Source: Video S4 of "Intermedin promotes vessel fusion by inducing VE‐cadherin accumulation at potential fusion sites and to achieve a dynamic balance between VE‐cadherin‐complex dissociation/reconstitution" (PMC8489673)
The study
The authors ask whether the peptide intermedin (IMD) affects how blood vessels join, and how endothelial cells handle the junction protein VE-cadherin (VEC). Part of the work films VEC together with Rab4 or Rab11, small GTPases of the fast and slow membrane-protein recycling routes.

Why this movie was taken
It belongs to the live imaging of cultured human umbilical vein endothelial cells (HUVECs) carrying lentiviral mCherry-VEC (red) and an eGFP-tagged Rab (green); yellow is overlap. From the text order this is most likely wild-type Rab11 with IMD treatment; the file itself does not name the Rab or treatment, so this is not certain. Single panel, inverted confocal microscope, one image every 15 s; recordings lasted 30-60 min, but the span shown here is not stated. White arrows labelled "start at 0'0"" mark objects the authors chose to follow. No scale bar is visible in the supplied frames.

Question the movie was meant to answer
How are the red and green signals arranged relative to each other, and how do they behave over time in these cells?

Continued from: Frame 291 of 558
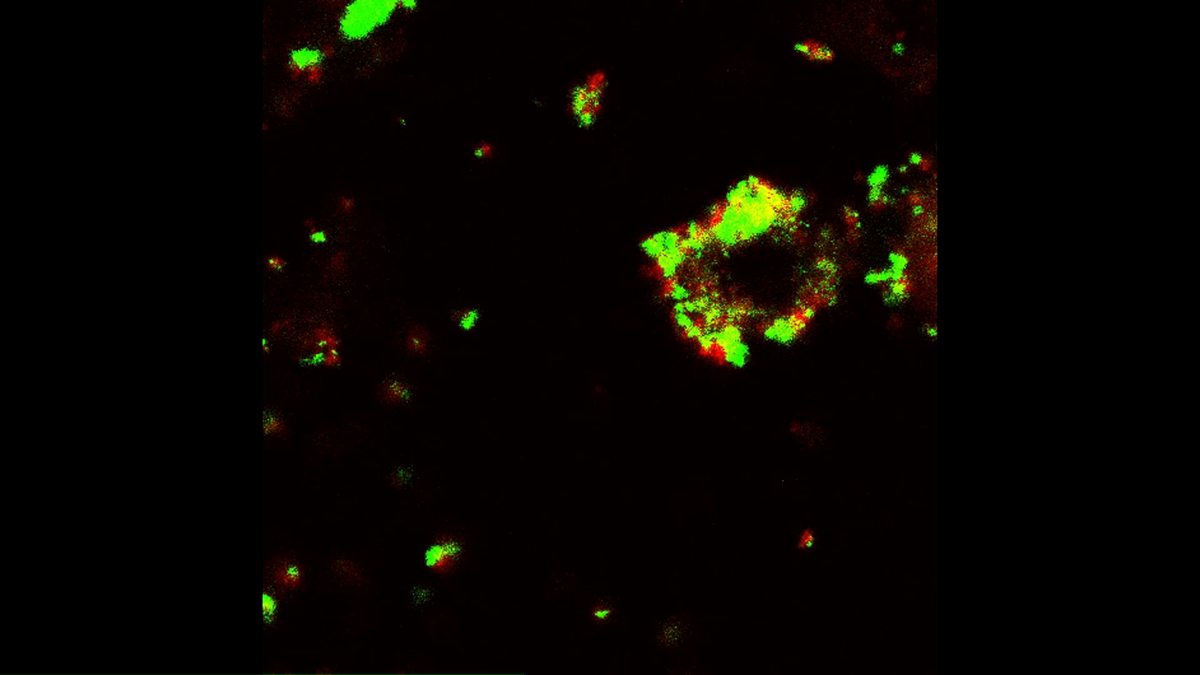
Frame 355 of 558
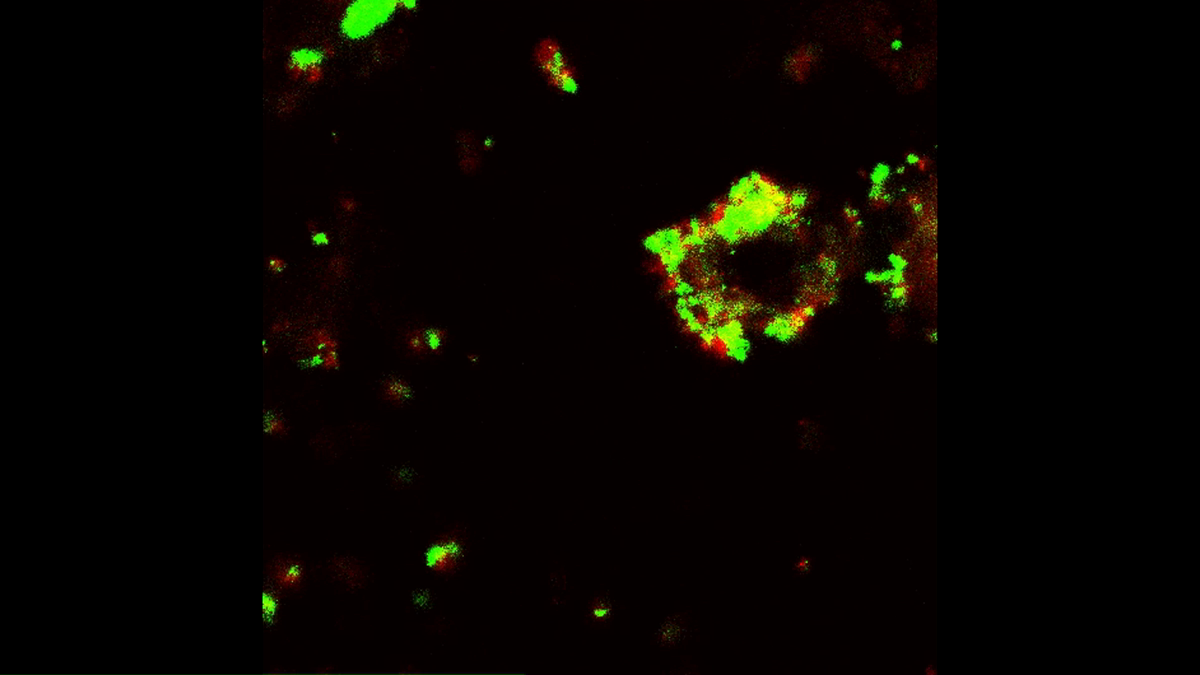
Carriers outside the perinuclear pool are making repeated approaches to each other, so their traffic is not simple outward export. The Rab-rich carrier that had moved toward the ring reverses, comes near a nearly stationary VEC-containing spot, backs off and dims, then returns to lie against it. A faint Rab spot near the elongated cluster brightens, and a similar one is then seen progressively nearer the VEC body that left the cluster, ending beside it. Alternating motor pull and brief tethering could explain this, but the spot's identity is uncertain and no fusion or cargo exchange is shown.

That VEC body has stopped its steady outward run. Its VEC becomes diffuse, probably from defocus, as does that of the carrier above the ring, whose Rab almost disappears.

The elongated cluster rocks from side to side while moving farther outward. Rab is again compact at the ring-facing end, with VEC outermost, so its earlier speckling was reversible, by rotation or regrouping of domains. The perinuclear pool keeps its shape but has now crept about a twentieth of the ring's width from its starting place. The most stable scattered spots have not shifted with it, so the cell's centre is slowly moving.

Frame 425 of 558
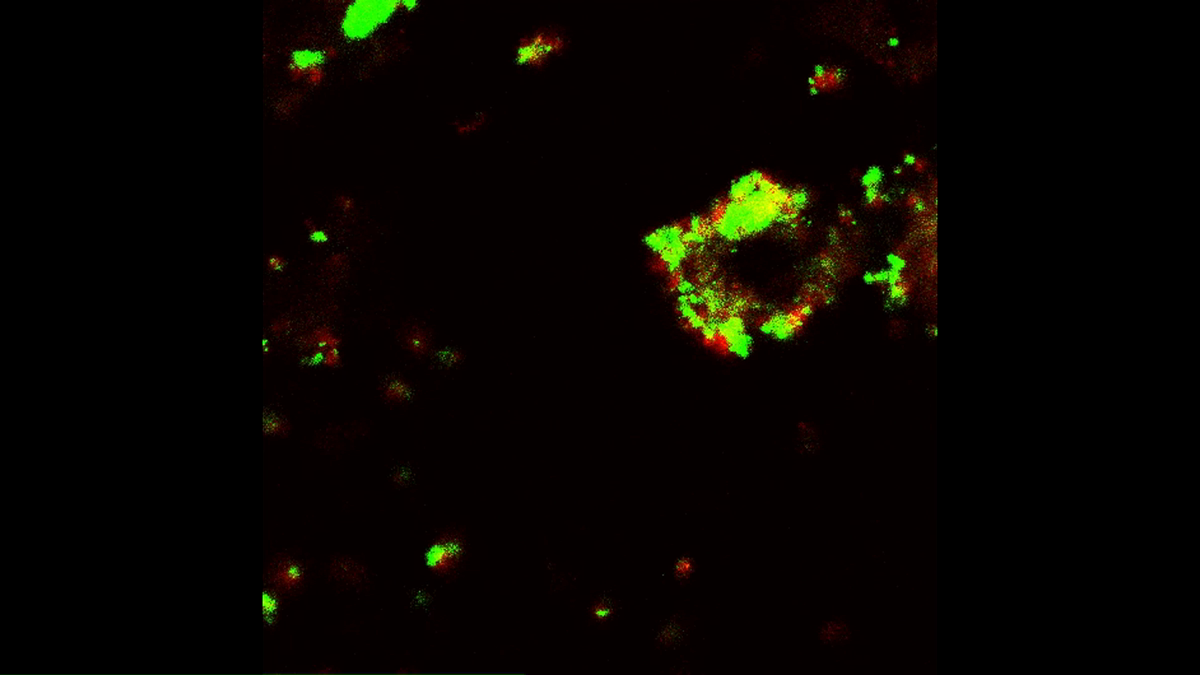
VEC carriers keep shuttling, and the clearest directed trip now runs past the perinuclear pool. The carrier that came in from the distant edge and lingered below the ring now travels about two-thirds of the ring's width, first edging nearer the ring, then curving away. Having come close to the pool without joining it, it shows that inward movement need not end in the recycling compartment. Its small Rab patch comes and goes while VEC persists. Another VEC-rich spot with little visible Rab moves inward from the field edge. Both paths fit motor transport along microtubules, though neither ends in visible delivery.

Other carriers reverse. The VEC body that left the elongated cluster parts from its Rab neighbour, doubles back, then turns again, briefly showing Rab before becoming a thin VEC streak. The Rab-rich carrier leaves its VEC neighbour, returns and backs off once more, which argues against stable fusion.

The elongated cluster pivots until it lies broadside to the ring, with VEC and Rab at about the same distance from it, so VEC is not always outermost. Above the ring, several Rab patches reappear around VEC, so their earlier loss was probably defocus or rotation rather than Rab release. The pool keeps its shape and continues its slow creep.

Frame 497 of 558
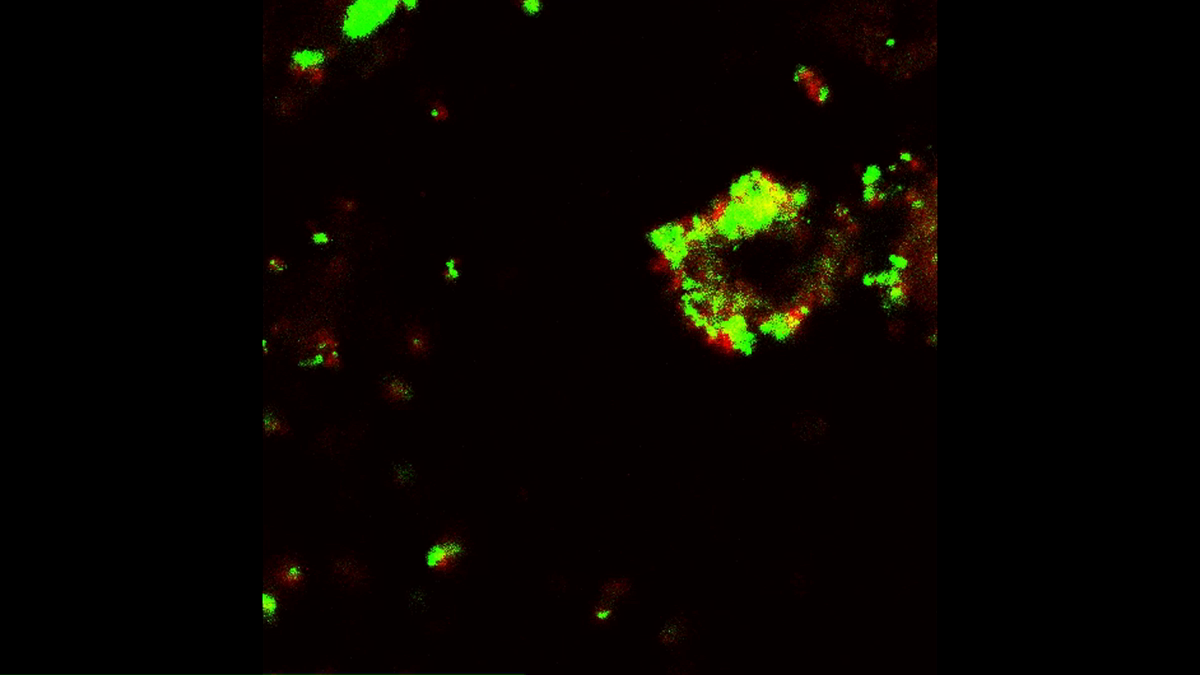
VEC carriers keep moving and meeting outside a perinuclear pool that keeps its shape while creeping slowly. The carrier that had travelled past the ring reverses briefly, then approaches a nearly stationary Rab/VEC spot, and its now diffuse VEC ends against it. Tethering or early fusion could follow such contact, but mere proximity looks the same. The VEC spot arriving from the field edge moves farther in, then fades, probably out of focus.

The elongated cluster travels outward until it largely leaves the field. A Rab-rich body at that edge late on may be its returning end. The VEC streak becomes compact and regains a Rab patch. The Rab-rich carrier again nears its VEC neighbour and disappears. Small Rab spots then appear farther off and a bright, lobed carrier is seen beyond them, perhaps the same one, leaving without lasting fusion.

Above the ring, the carrier turns from sideways to steep. Rab shrinks to one end, then marks both tips again, with VEC between, favouring persistent domains on one endosome that rotates in and out of focus.

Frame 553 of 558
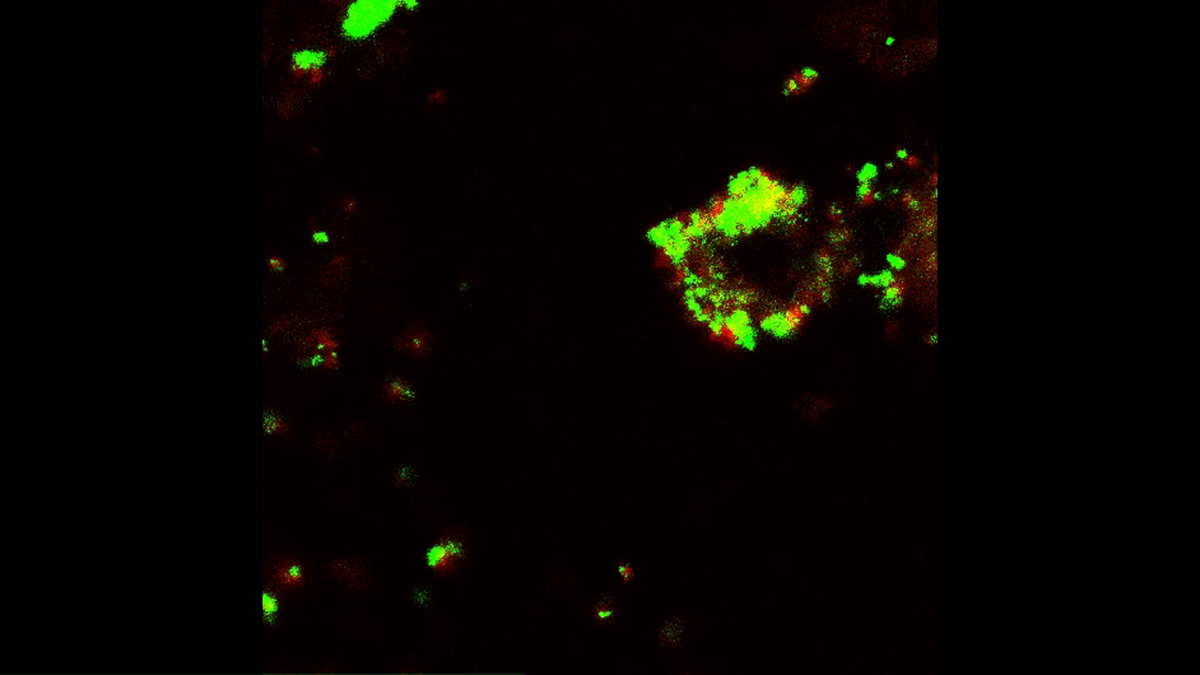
Repeated contact between VEC carriers again ends in separation. The carrier that had reached the nearly stationary Rab/VEC spot becomes compact and shows its own Rab patch, backs off as its VEC blurs, then returns, stretches toward its neighbour and finally sits clear of it with Rab attached. This weakens the case for fusion and favours brief tethering or opposing motor pulls, though cargo exchange during contact cannot be excluded.

Above the ring, the carrier turns from steep through sideways to the opposite tilt. Several Rab patches show midway, then Rab marks both tips again with VEC between, as expected for stable domains on one rotating endosome, or a firmly tethered chain.

The lobed Rab carrier compacts and nearly vanishes, probably leaving focus. The body that had left the elongated cluster carries a Rab patch that changes side, blurs, and sharpens once more with Rab at one end before only VEC is visible in the last image. Rab therefore seems to stay with it through each loss of focus.

The perinuclear pool persists but has crept about a tenth of the ring's width since the start. Overall, Rab and VEC often travel together as adjacent domains, but delivery to the surface is never shown.

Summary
Endothelial cells take up VE-cadherin (VEC) from junctions and, as known from other work, can return it to the surface through Rab-marked endosomes; intermedin was reported to relocate VEC through Rab11 [PMC6035189]. Here VEC and the eGFP-Rab, probably Rab11, occupy a perinuclear pool that keeps its shape but creeps about a tenth of its width, while a minority of carriers outside it travel. The first new image comes at frame 22. A small VEC/Rab carrier sharpens beside the pool at the authors' 3'15" (frame 101); its blurred signal was already nearby, so entry into focus is likelier than budding. Carriers touch and bridge around frame 193, then one leaves (frame 241). The elongated cluster rocks and travels outward by about one ring width, largely leaving the field by frame 497. A carrier arrowed at the far edge comes in, lingers below the ring without joining the pool, passes it after about frame 375, and meets and leaves another spot by frame 553. This stop-and-go traffic fits motor transport along microtubules with brief tethering, although neither is labelled; in reconstituted vesicles, opposing motors alone give runs, pauses and reversals, often preceded by elongation [PMC10662051]. The film holds 75 distinct images, mostly about seven frames each. At 15 s per image it spans roughly 18 minutes, which agrees with the 3'15" label to within one image.

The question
The movie answers this partly. Rab and VEC overlap most in the perinuclear pool, where crowding and very bright signal may exaggerate it. On separate carriers they are mainly adjacent, with some mixing between them (frames 1, 23, 193 and 355). They often stay paired while carriers move, turn and stretch, as the elongated cluster shows from frame 1 to 355, the far-edge carrier from frame 1 to 553, and the carrier above the ring from frame 193 to 553. Rab sometimes fades while VEC remains, but it usually returns when the carrier sharpens, so defocus or rotation could explain this. Resolution cannot separate domains of one endosome from tethered vesicles. The elongated cluster is nearly as long as the ring's dark centre; if that is the nucleus, it is probably a group of endosomes rather than one. Delivery to the surface is not shown, and without a control an effect of intermedin cannot be judged.

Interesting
1. Rab and VEC keep separate domains through large rotations, with Rab repeatedly at both tips of one carrier (frames 241, 497 and 553). Endosomes may sort VEC away from Rab-rich exit sites. Confidence is moderate; simultaneous two-channel super-resolution imaging or correlative electron microscopy could distinguish domains from tethered vesicles.

2. Carriers repeatedly meet and part without visible merging (frames 193–241 and 497–553). This could be brief tethering, perhaps with cargo transfer. I am confident of the approaches, but not of membrane contact or exchange. Photoconverting VEC on one carrier would test transfer, and depleting tethering factors would test the mechanism.

3. Many scattered VEC/Rab spots barely move from frame 1 to 553, the most stable by less than a hundredth of the ring's width, while others cross more than a ring width and the pool itself creeps. Some endosomes may be anchored or lack active motors, or may lie in less active neighbouring cells; such complete stillness could also mean material left stuck to the dish, outside living cytoplasm. I am confident of the difference, but not its cause. Volume imaging with membrane and microtubule labels, plus nocodazole or motor inhibition, would help.

